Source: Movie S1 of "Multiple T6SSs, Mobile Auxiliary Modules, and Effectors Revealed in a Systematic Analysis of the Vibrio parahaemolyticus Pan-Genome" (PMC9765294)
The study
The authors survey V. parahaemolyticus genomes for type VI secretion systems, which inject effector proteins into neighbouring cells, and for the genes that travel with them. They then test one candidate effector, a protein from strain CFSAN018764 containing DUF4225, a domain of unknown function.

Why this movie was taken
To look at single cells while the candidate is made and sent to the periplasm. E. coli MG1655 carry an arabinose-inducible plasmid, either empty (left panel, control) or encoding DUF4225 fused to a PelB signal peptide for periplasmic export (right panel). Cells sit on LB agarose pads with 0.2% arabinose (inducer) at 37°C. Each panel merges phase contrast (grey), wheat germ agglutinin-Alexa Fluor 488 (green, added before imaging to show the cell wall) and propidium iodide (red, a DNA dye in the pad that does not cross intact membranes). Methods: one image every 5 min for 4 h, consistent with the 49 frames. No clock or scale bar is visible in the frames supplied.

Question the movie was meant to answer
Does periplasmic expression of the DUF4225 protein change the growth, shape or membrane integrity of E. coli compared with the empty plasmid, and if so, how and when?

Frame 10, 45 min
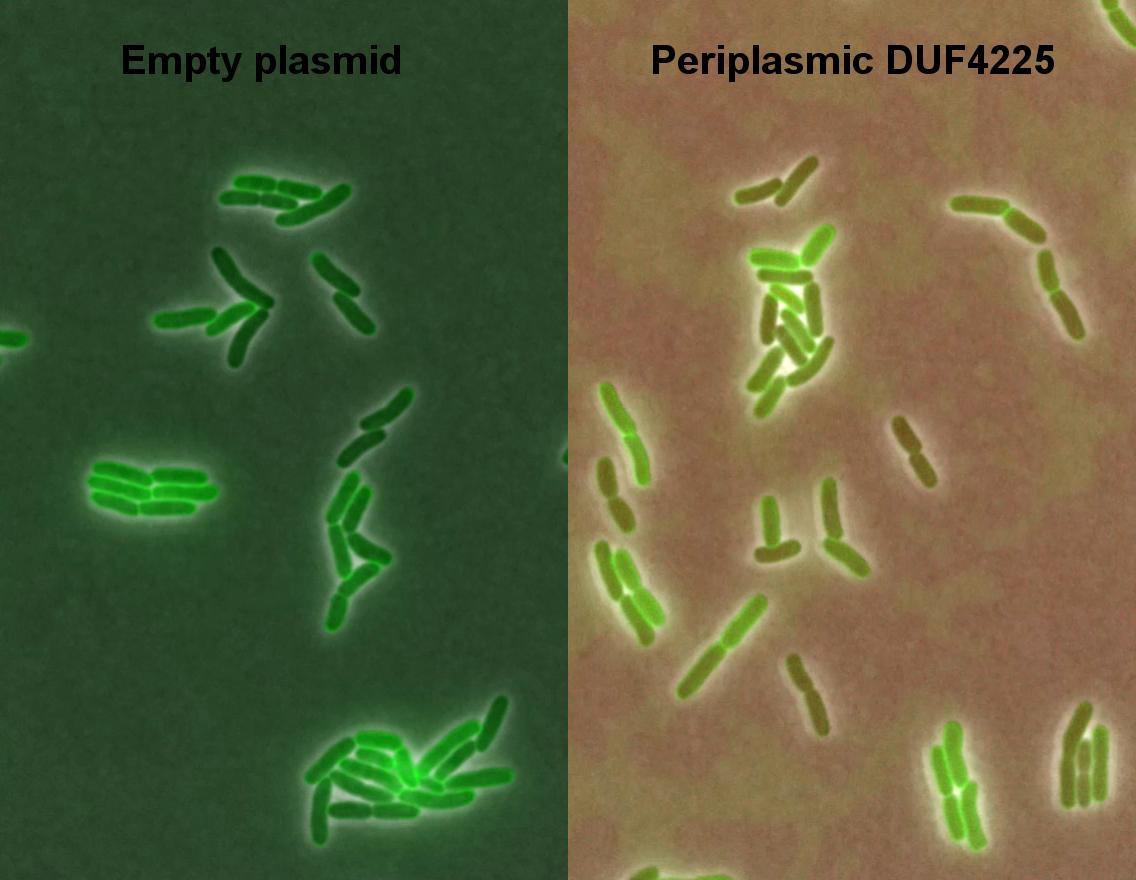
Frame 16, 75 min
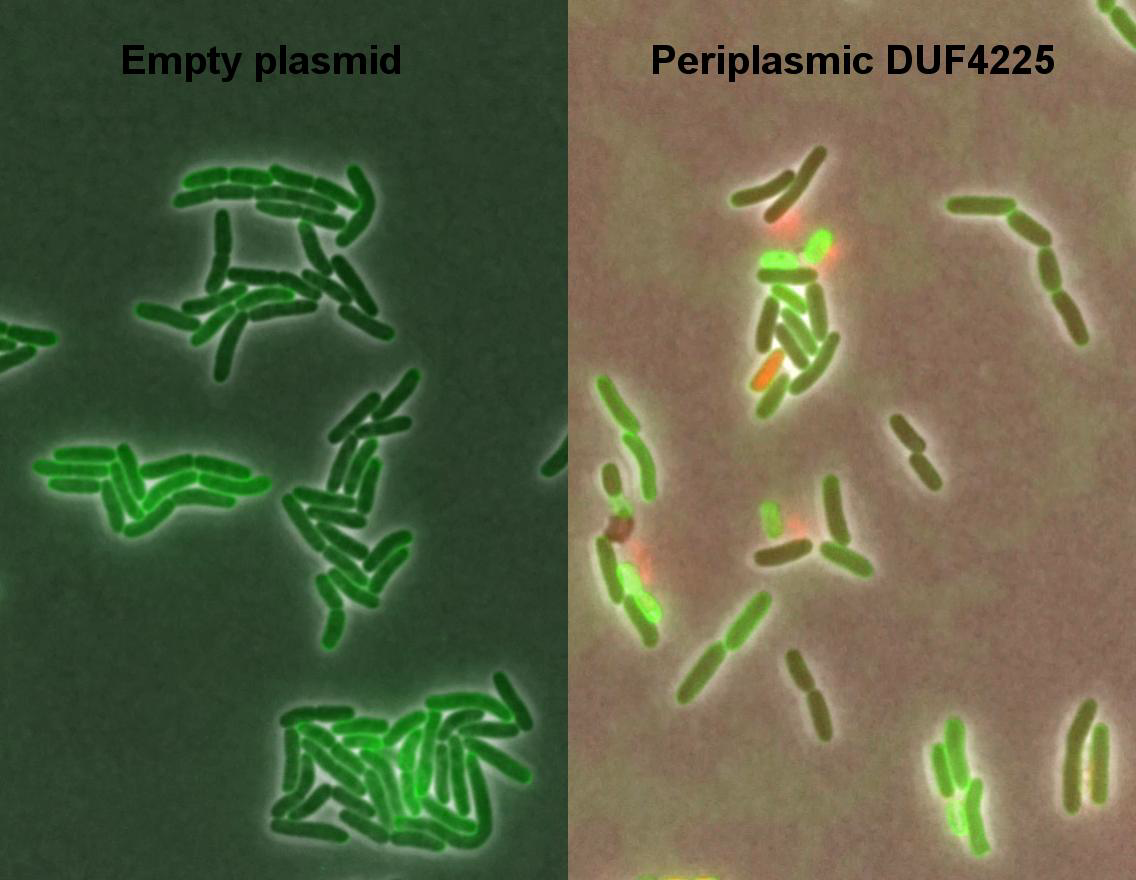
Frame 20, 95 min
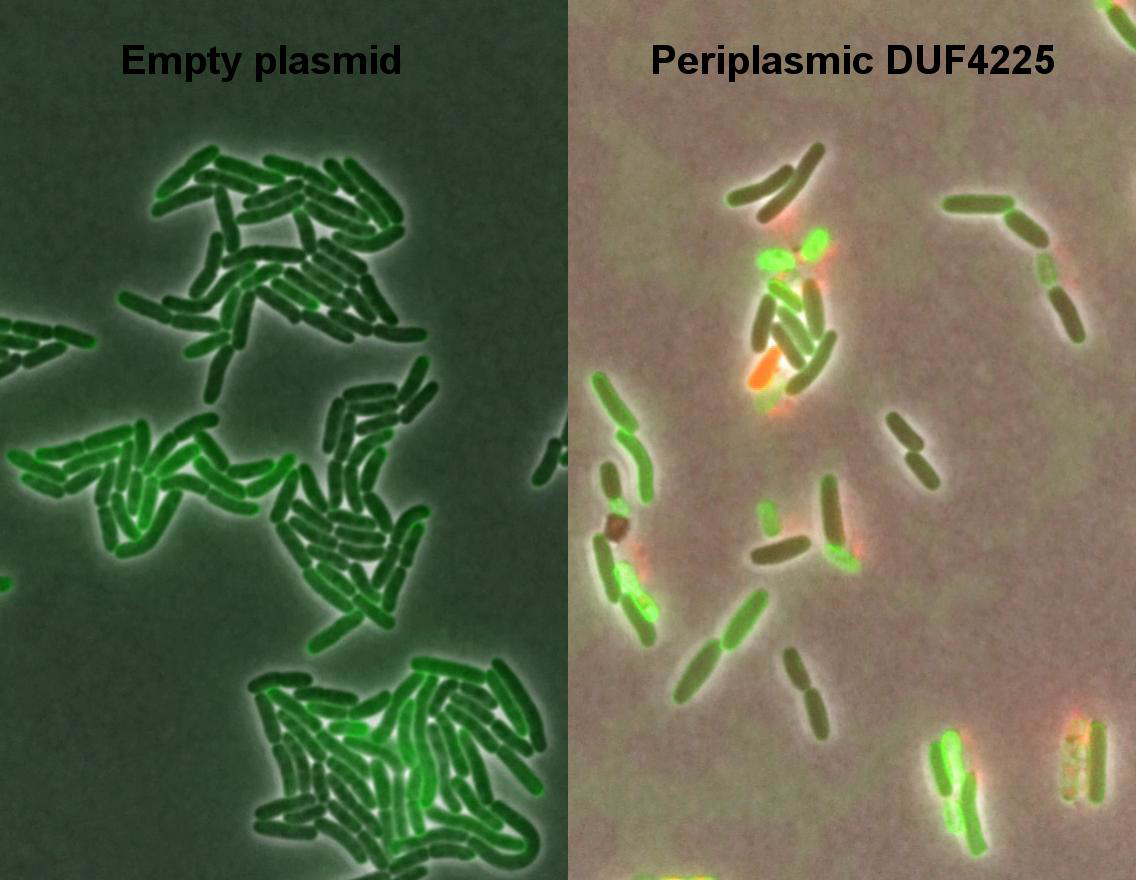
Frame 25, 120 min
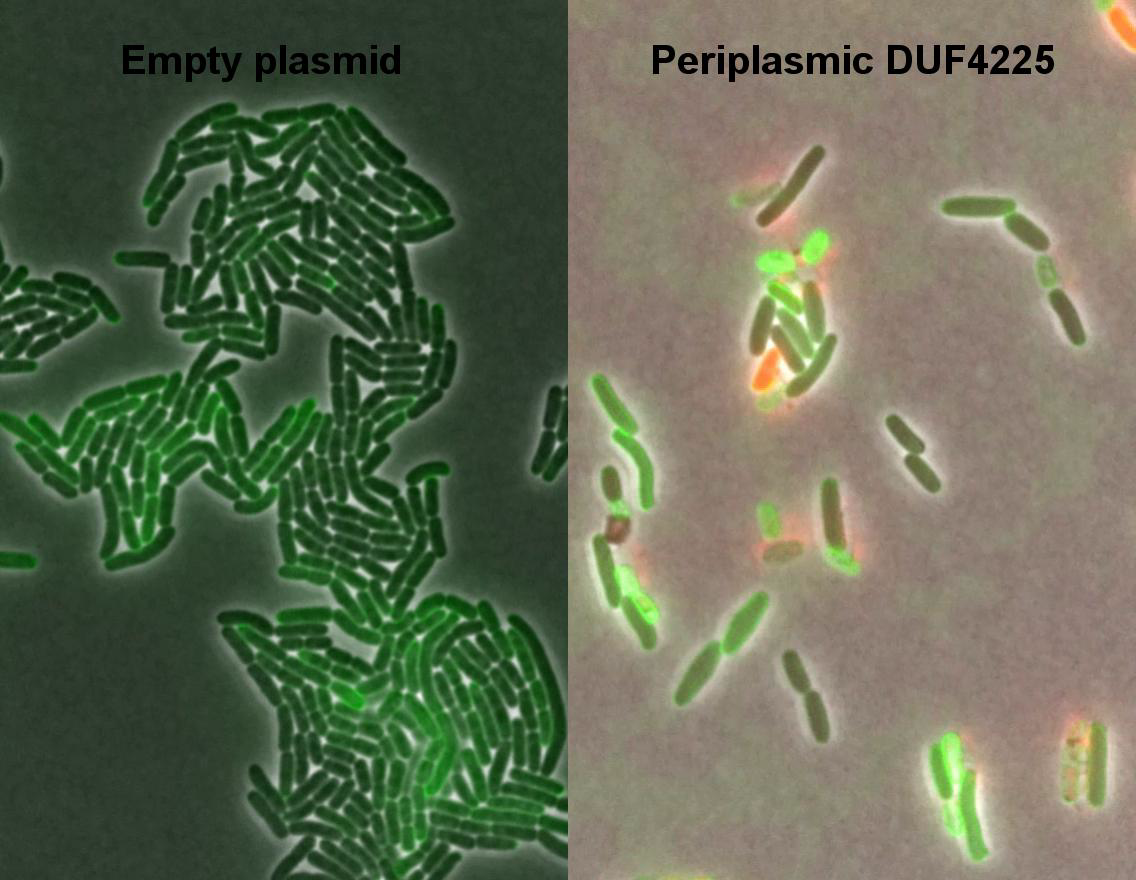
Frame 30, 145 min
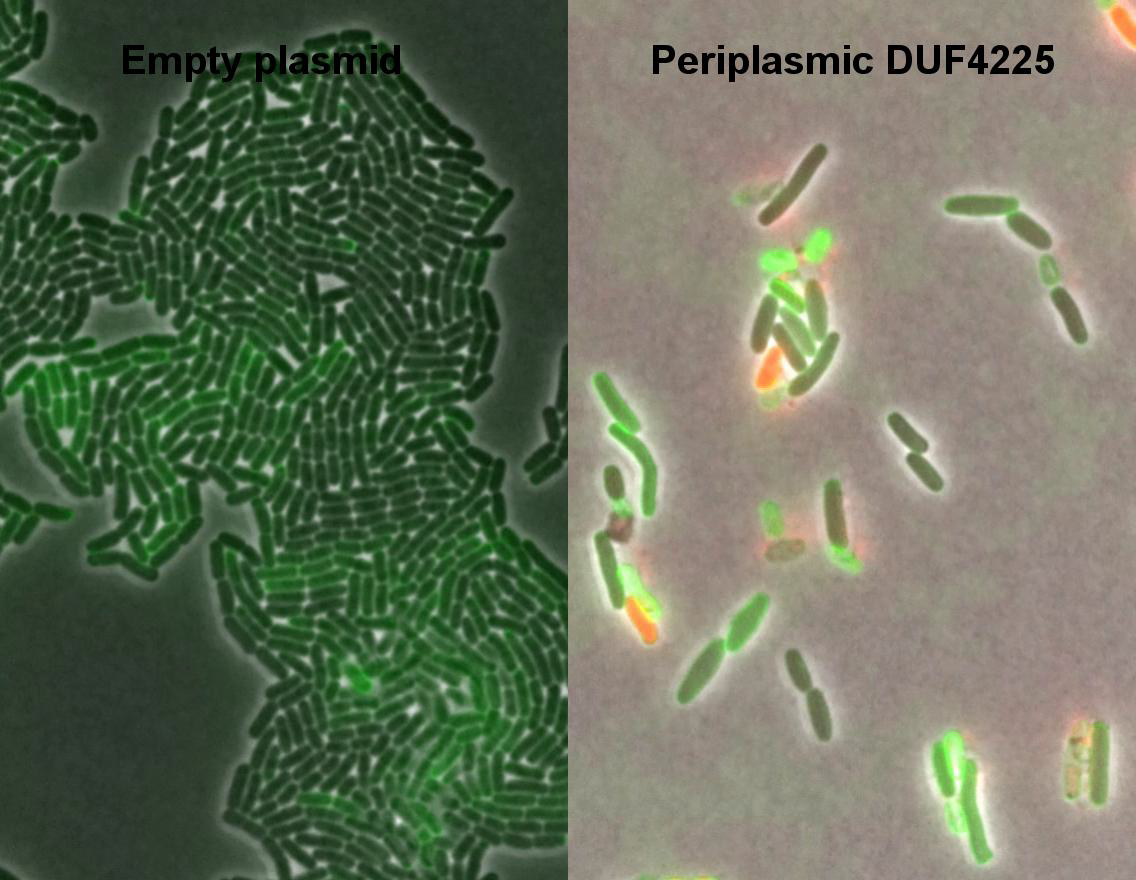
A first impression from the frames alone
A lectin-poor round body leaves its envelope, lasts about two hours, then disappears. Seen: a cell already slightly broad at 45 min becomes a compact, phase-dense, lectin-poor body beside a labelled remnant by 60 min. It is a smooth pale sphere at 180-185 min and is gone by 190 min, leaving specks. Inference: this looks like escape of a protoplast through a local wall gap with the inner membrane still largely sealed. If so, in this cell the wall failed first and the membrane held for two hours, opposite to the leaky rods. Losing the outer membrane would also let periplasmic toxin diffuse away, which could explain the long survival. It is one cell, and weak internal dye cannot be excluded in the merged image.

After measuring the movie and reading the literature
A poisoned bacterium sheds its coat, then bursts
One bacterium making the toxin slipped out of its dye-labelled outer coat as a round body that lasted about two hours, swelled and became paler, and then vanished between two frames; whether its membrane stayed sealed cannot be settled from this movie.

Untested, first: this is one body in one movie, among 29 segmented objects in the toxin panel. No second movie exists. Which layers the body has, whether its membrane was sealed, and what made it burst all need labels or raw channels that are not supplied.

What is seen is clear. At 55 min the cell is a slightly broad rod. At 60 min a grey round body sits beside a bright green stub. The lectin label was not bleached: the stub's half of the area rises from 23 to about 38 thousand units, the body's half falls from 23 to about 10, and the total stays near 50-60. The paper's own lectin panel shows the stub and nothing visible at the body. The body lasts 125 min, growing from 24 to 30.5 pixels while its contrast falls. It is a smooth pale sphere at 180-185 min, and specks at 190 min. The first reader's observation stands.

The reading stands in part. Escape from an opened envelope, as a wall-deficient body, fits best. A membrane sealed for two hours is neither shown nor excluded. Towards leakage: about a third of the contrast goes at once, a weak red peak sits on the body, and faint spots appear in the published dye panels. Against leakage: red at 60 min equals the sister's, never floods, and its average (22-32) overlaps dark rods beside lysed cells (16-29). Contrast also recovered between 60 and 90 min, and the central red fell from 35 to 22 in the final sphere, neither of which steady leakage predicts. DNA stuck to the outside would explain some red. Outer membrane could remain, because lectin was given only before imaging. Toxin loss as the reason for survival has no evidence, and many intact rods in the panel also last.

The authors describe shrinkage, lost contents, DNA leakage and late internal staining, and leave the target open between wall and membrane. This body is visible in Fig. 4B but not remarked on. The nearest known result is beta-lactam bulging through a wall hole, which bursts within minutes; phage rounding, saccharin bulges and wall-less E. coli are related. What is left as new is small: this toxin, separation from a labelled stub, and the long duration, in one cell. It mildly fits a wall target, as does the amidase-like culture curve.

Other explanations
(1) Inner membrane sealed for two hours (first reader): for, red equals the sister's at 60 min, never floods, and mask-mean red overlaps dark rods near lysed cells; against, centred red peak, faint spots in the PI panels, early contrast drop. About 0.35.

(2) Spheroplast keeping some outer membrane: WGA was given only before imaging, so new or label-free membrane is dark. PMC7991099 shows outer membrane matters to wall-less E. coli. Not excluded; about 0.35, overlaps with the best explanation and with (1).

(3) Unbounded lump of dead cytoplasm: for, weak red and lost contrast; against, regular swelling to a smooth sphere and abrupt loss. About 0.15.

(4) Focus, drift, splice or display artefact: against, neighbours stay in place, no frame-difference jump at 55-60 min, published channels agree. Display scaling does change phase brightness, so darkness values are approximate. Under 0.03.

(5) Loss of toxin explains long survival: untested, and weak, since many intact rods in the panel also last 4 h.

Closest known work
NEAREST OPENED: PMC8372035: beta-lactam E. coli bulge through a wall hole in seconds, swell for minutes, then explode. Same: protrusion through a wall defect, swelling, burst. Left as new: the DUF4225 setting, a body separated from a lectin-labelled stub, and 125 min duration, in 1 cell.

PMC8289217 (opened): phage T4/T7 E. coli lyse from rods or after rounding (T7 90% spherical). Same: rounding then burst. Differs: phage; no labelled stub in passages read.

PMC7991099 (opened): wall-less E. coli L-forms in hypertonic medium; lyse when the outer membrane is lost. A caution against assuming no outer membrane here.

PMC12081710 (opened): saccharin bulge-mediated lysis of MG1655.

PMC10328246 (opened): wall-cutting T6SS toxin Tae1 lyses E. coli; no round body in passages read.

PMC8667616 (opened): membrane protrusion through weakened wall, vesicle scale.

PMC4834629: abstract only.

The DUF4225 search gave the source paper only as a study of this domain.

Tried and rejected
Bleaching or dilution for low lectin: rejected, one-frame change with label gained by the stub. Phase darkness faking red: rejected for isolated rods (2-16). Neighbour's DNA cloud as the source of body red: reduced by the gap of about 5 below the body but not rejected, as dark rods beside lysed cells read 16-29. First segmentation failed after 175 min and shrank falsely from 140 min; replaced by edge fitting. Search for more bodies: none; the other hits were judged rods or ghosts by position and eye. My first draft called the dye signal 2-3 times intact rods; that used isolated rods only and is withdrawn.

